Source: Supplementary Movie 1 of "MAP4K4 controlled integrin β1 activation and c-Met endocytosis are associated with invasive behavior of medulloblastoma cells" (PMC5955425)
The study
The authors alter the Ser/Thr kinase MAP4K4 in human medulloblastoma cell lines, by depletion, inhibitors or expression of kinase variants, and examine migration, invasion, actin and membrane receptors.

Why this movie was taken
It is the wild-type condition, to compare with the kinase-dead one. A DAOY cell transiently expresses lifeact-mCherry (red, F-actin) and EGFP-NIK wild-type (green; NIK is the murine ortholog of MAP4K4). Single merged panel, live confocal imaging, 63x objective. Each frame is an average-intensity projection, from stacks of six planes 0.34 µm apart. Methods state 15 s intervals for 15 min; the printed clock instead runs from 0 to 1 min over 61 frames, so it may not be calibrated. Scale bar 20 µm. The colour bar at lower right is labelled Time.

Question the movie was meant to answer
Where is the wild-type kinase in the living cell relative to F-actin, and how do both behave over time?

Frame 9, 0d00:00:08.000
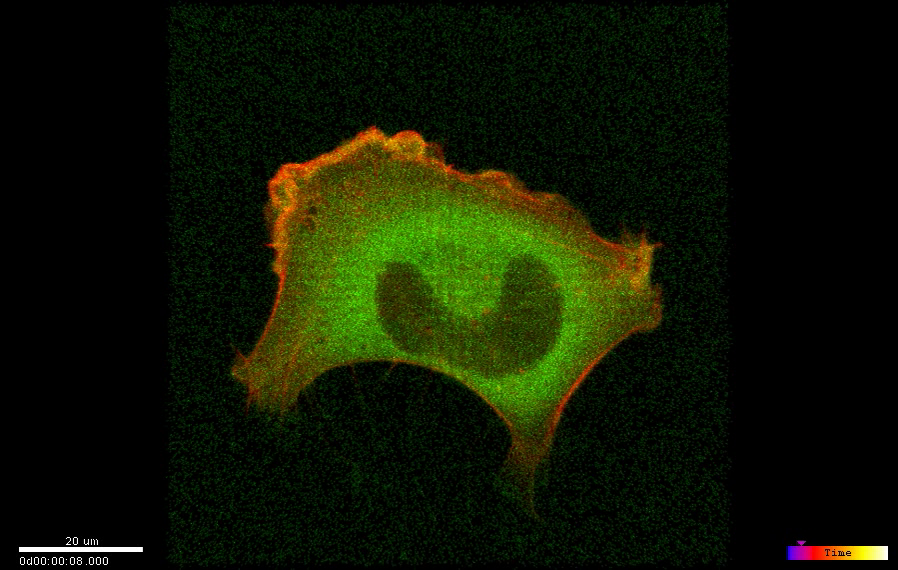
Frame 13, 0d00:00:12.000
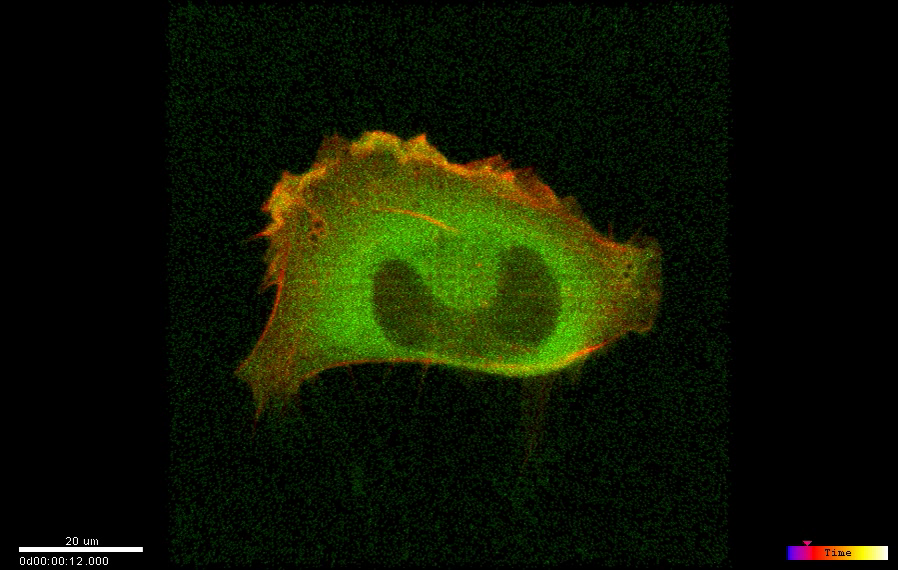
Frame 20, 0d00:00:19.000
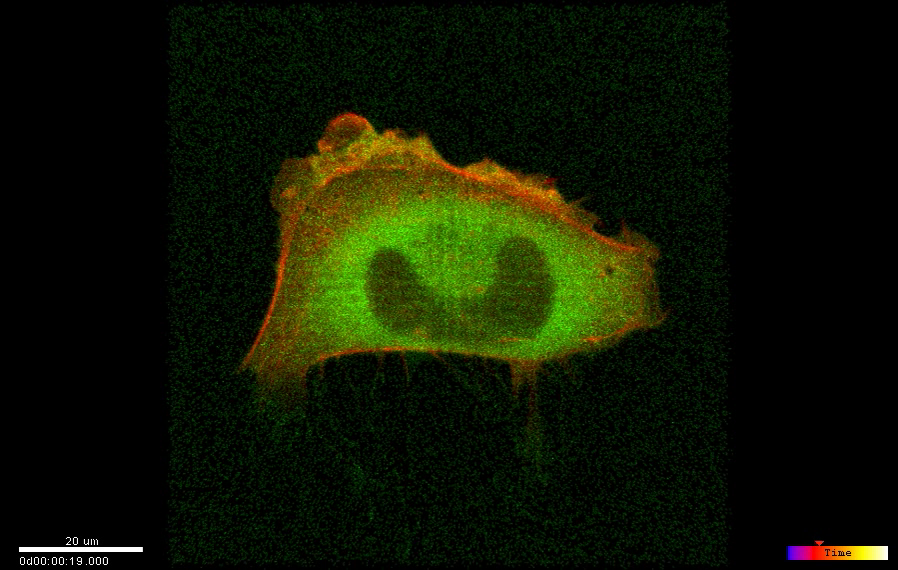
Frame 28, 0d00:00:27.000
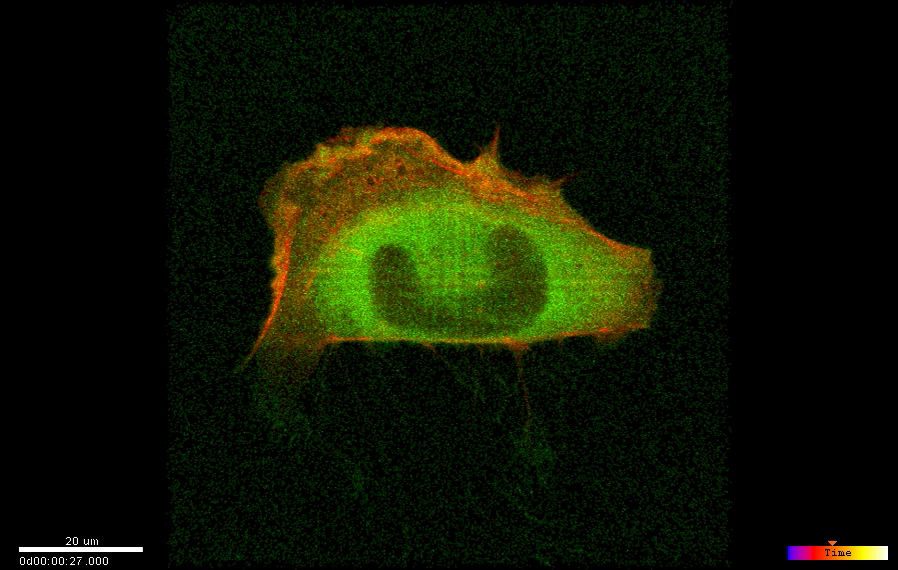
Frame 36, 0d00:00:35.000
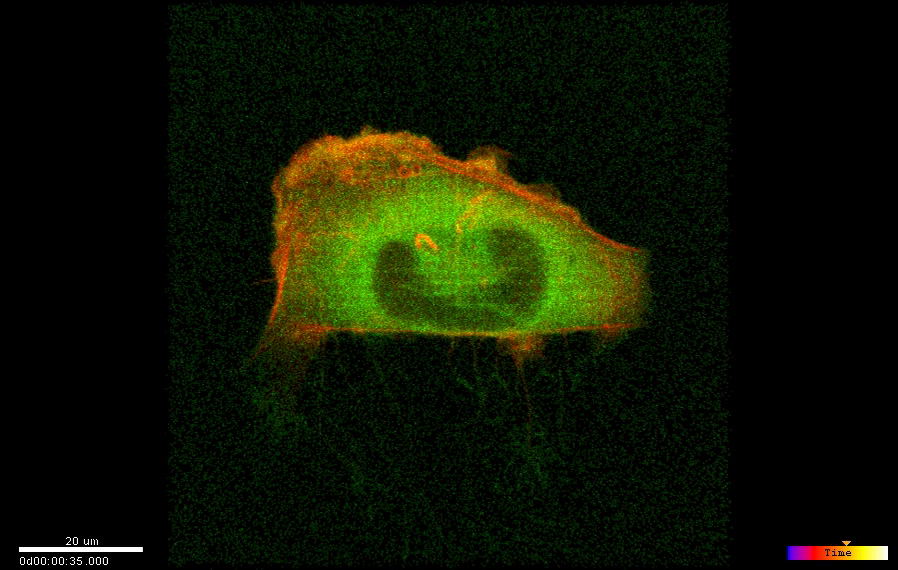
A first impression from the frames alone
Dark voids gain an F-actin rim late, shrink into a solid actin patch and vanish, in three successive episodes. Seen: each group first appears as kinase-free voids with little lifeact rim, then gains a clear rim (11-14; 35-36; 42), condenses into a bright lifeact patch (16; 37-38; 43) and is soon gone. Known: in ordinary macropinocytosis actin builds the cup and is usually lost soon after closure, although actin flashes on phagosomes and macropinosomes have been described. Inference: a repeated sequence with late actin favours recoating that squeezes, recycles or expels the compartment over simple uptake. The notes call these probable macropinosomes but do not describe this order. If such vesicles are re-expelled or shrunk, receptor uptake in this cell may be less productive than the void count suggests.

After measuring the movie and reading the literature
A few cell bubbles gain actin, then fade
In one tumour cell, five of eight small bubble-like spots behind the ruffling edge gained a brighter actin shell after they appeared, but only two of these five then lost their dark centre, which fits the short-lived actin coat already known on newly swallowed fluid bubbles.

First, what could not be tested. Deciding whether these voids shrink, are expelled or leave the imaged depth needs separate planes plus fluid and membrane markers. This movie is an average of six planes with neither marker. So the cause is open.

What is seen is narrower than the claim. In one wild-type cell I tracked eight voids by hand. Five gained an actin rim after first sight; three were rimmed at or almost at first sight. Loss of the dark green interior could be tested in six and happened in three. The full order, late rim then loss, was met by two of eight: void 1A in the first group and 2B in the second. 1A is the strong case. It moves about 4 um inward, its ring rises from 80 to 155 units over frames 9-16, and its green void falls to noise by 15-18. An automatic search found it too. Even there a small ring remains at 19-20.

Against the claim: 2A and 2C keep much of their green void, 3B gains and sheds its rim while its void stays and only slowly weakens, and the third episode's bright patch is a neighbour. Two other voids found automatically never gained a rim while tracked. Apart from 1A, the area-rim correlations are weak or go the other way.

The second movie is the kinase-dead condition. Its one large void gains a rim late, keeps its area at 1.7-2.6 um2 and loses much of the rim at the end. A late rim thus needs neither wild-type kinase nor shrinkage. An edge gap in that movie imitates rim gain with area loss, so the measurement alone does not identify a vesicle.

I favour newly formed macropinosomes passing through a transient actin coat, with mixed fates, at about 0.6. Leaving the imaged slab is a serious alternative for the vanishing ones; re-expulsion is possible but unsupported here.

The source paper mentions F-actin-coated vesicles and pictures these very vesicles in Fig. 4A, without describing the order or loss. Its supplements, read here, add nothing on it. The nearest paper, PMC8590015, already shows a transient Lifeact peak on newly formed macropinosomes, squeezing, and frequent collapse. Actin flashes on phagosomes were inversely related to expulsion, so late actin does not itself argue against uptake.

What is left as new is small: the per-vesicle order in one NIK-expressing cell, and a possible difference in coat lifetime that one cell per condition cannot establish.

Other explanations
1. Voids leave the imaged slab, leaving an actin-coated cap in view (about 0.35 for the voids that vanish). For: six planes 0.34 um apart averaged; inward movement into thicker cytoplasm; a small ring is seen again at frames 19-20; the kinase-dead void's red centre fills (93 to 201) with no loss of green void; 2A's red centre fills while its green void persists. Against: 1A's rim brightens and narrows rather than simply dimming. Cannot be separated without the stacks.
2. Active actin squeezing or re-expulsion (first reader; about 0.15 for the vanishing voids). For: rim up as void falls in 1A and 2B; published collapse of macropinosomes that keep their coat. Against: 2A, 2C, 3B and the kinase-dead void gain rims without clear void loss; group 1 moves inward, away from the edge; no marker of release.
3. Gaps open to the outside (about 0.1). For: they arise beside ruffles, and in the kinase-dead movie an edge gap closing between protrusions gave rim gain (0.60 to 1.41) and area loss (1.48 to 0.63) by the same measurement, so the measurement alone does not prove a vesicle. Against: 1A is a discrete round void that travels about 4 um inside the cell.
4. Noise, focus or display (under 0.05 for 1A; not excluded for the weaker correlations). Against: 1A is several SD above random positions and was found automatically.

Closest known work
Nearest: PMC8590015 (opened; Phafin2, RPE1 cells). Transient Lifeact-mCherry peak on newly formed macropinosomes, squeezing, inward passage and uncoating; only about 40% of wild-type macropinosomes gain endosomal identity; without Phafin2 they retain FilaminA, collapse and likely re-fuse. Same: transient coat, mixed fates. Differs: sealing was tested there; no MAP4K4. Left as new: only the per-vesicle order in a NIK-expressing DAOY cell (2 of 8 voids).
PMC8236918 (opened; CYRI-A): Lifeact rises at forming macropinosomes and both signals drop after roughly 90 s. Similar timescale; void collapse not described in passages read.
PMC2920849 (opened): actin flashes on Cryptococcus phagosomes, inversely related to expulsion and not propulsive. Differs: permeabilised phagosomes.
PMC8355319 (opened): forming macropinosomes that retract under PI3K inhibition.

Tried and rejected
Three like episodes: rejected; 3B runs the opposite way (+0.68). Rims always late: rejected by 3 of 8. Rim gain implies void loss: rejected by 2A, 2C, 3B and the kinase-dead void (area-rim correlation +0.24). An automatic census as a rate: rejected, since it misses visible voids, depends on threshold (10, 5 or 1 wild-type tracks; 21, 8 or 7 kinase-dead) and splits the large void. A kinase-dead event with rim gain and area loss was checked and is an edge gap. Splice or focus jump: none. Group-wide red excess: contaminated by bright edges, not used. Wrong movie identity: resolved by Fig. 4A.

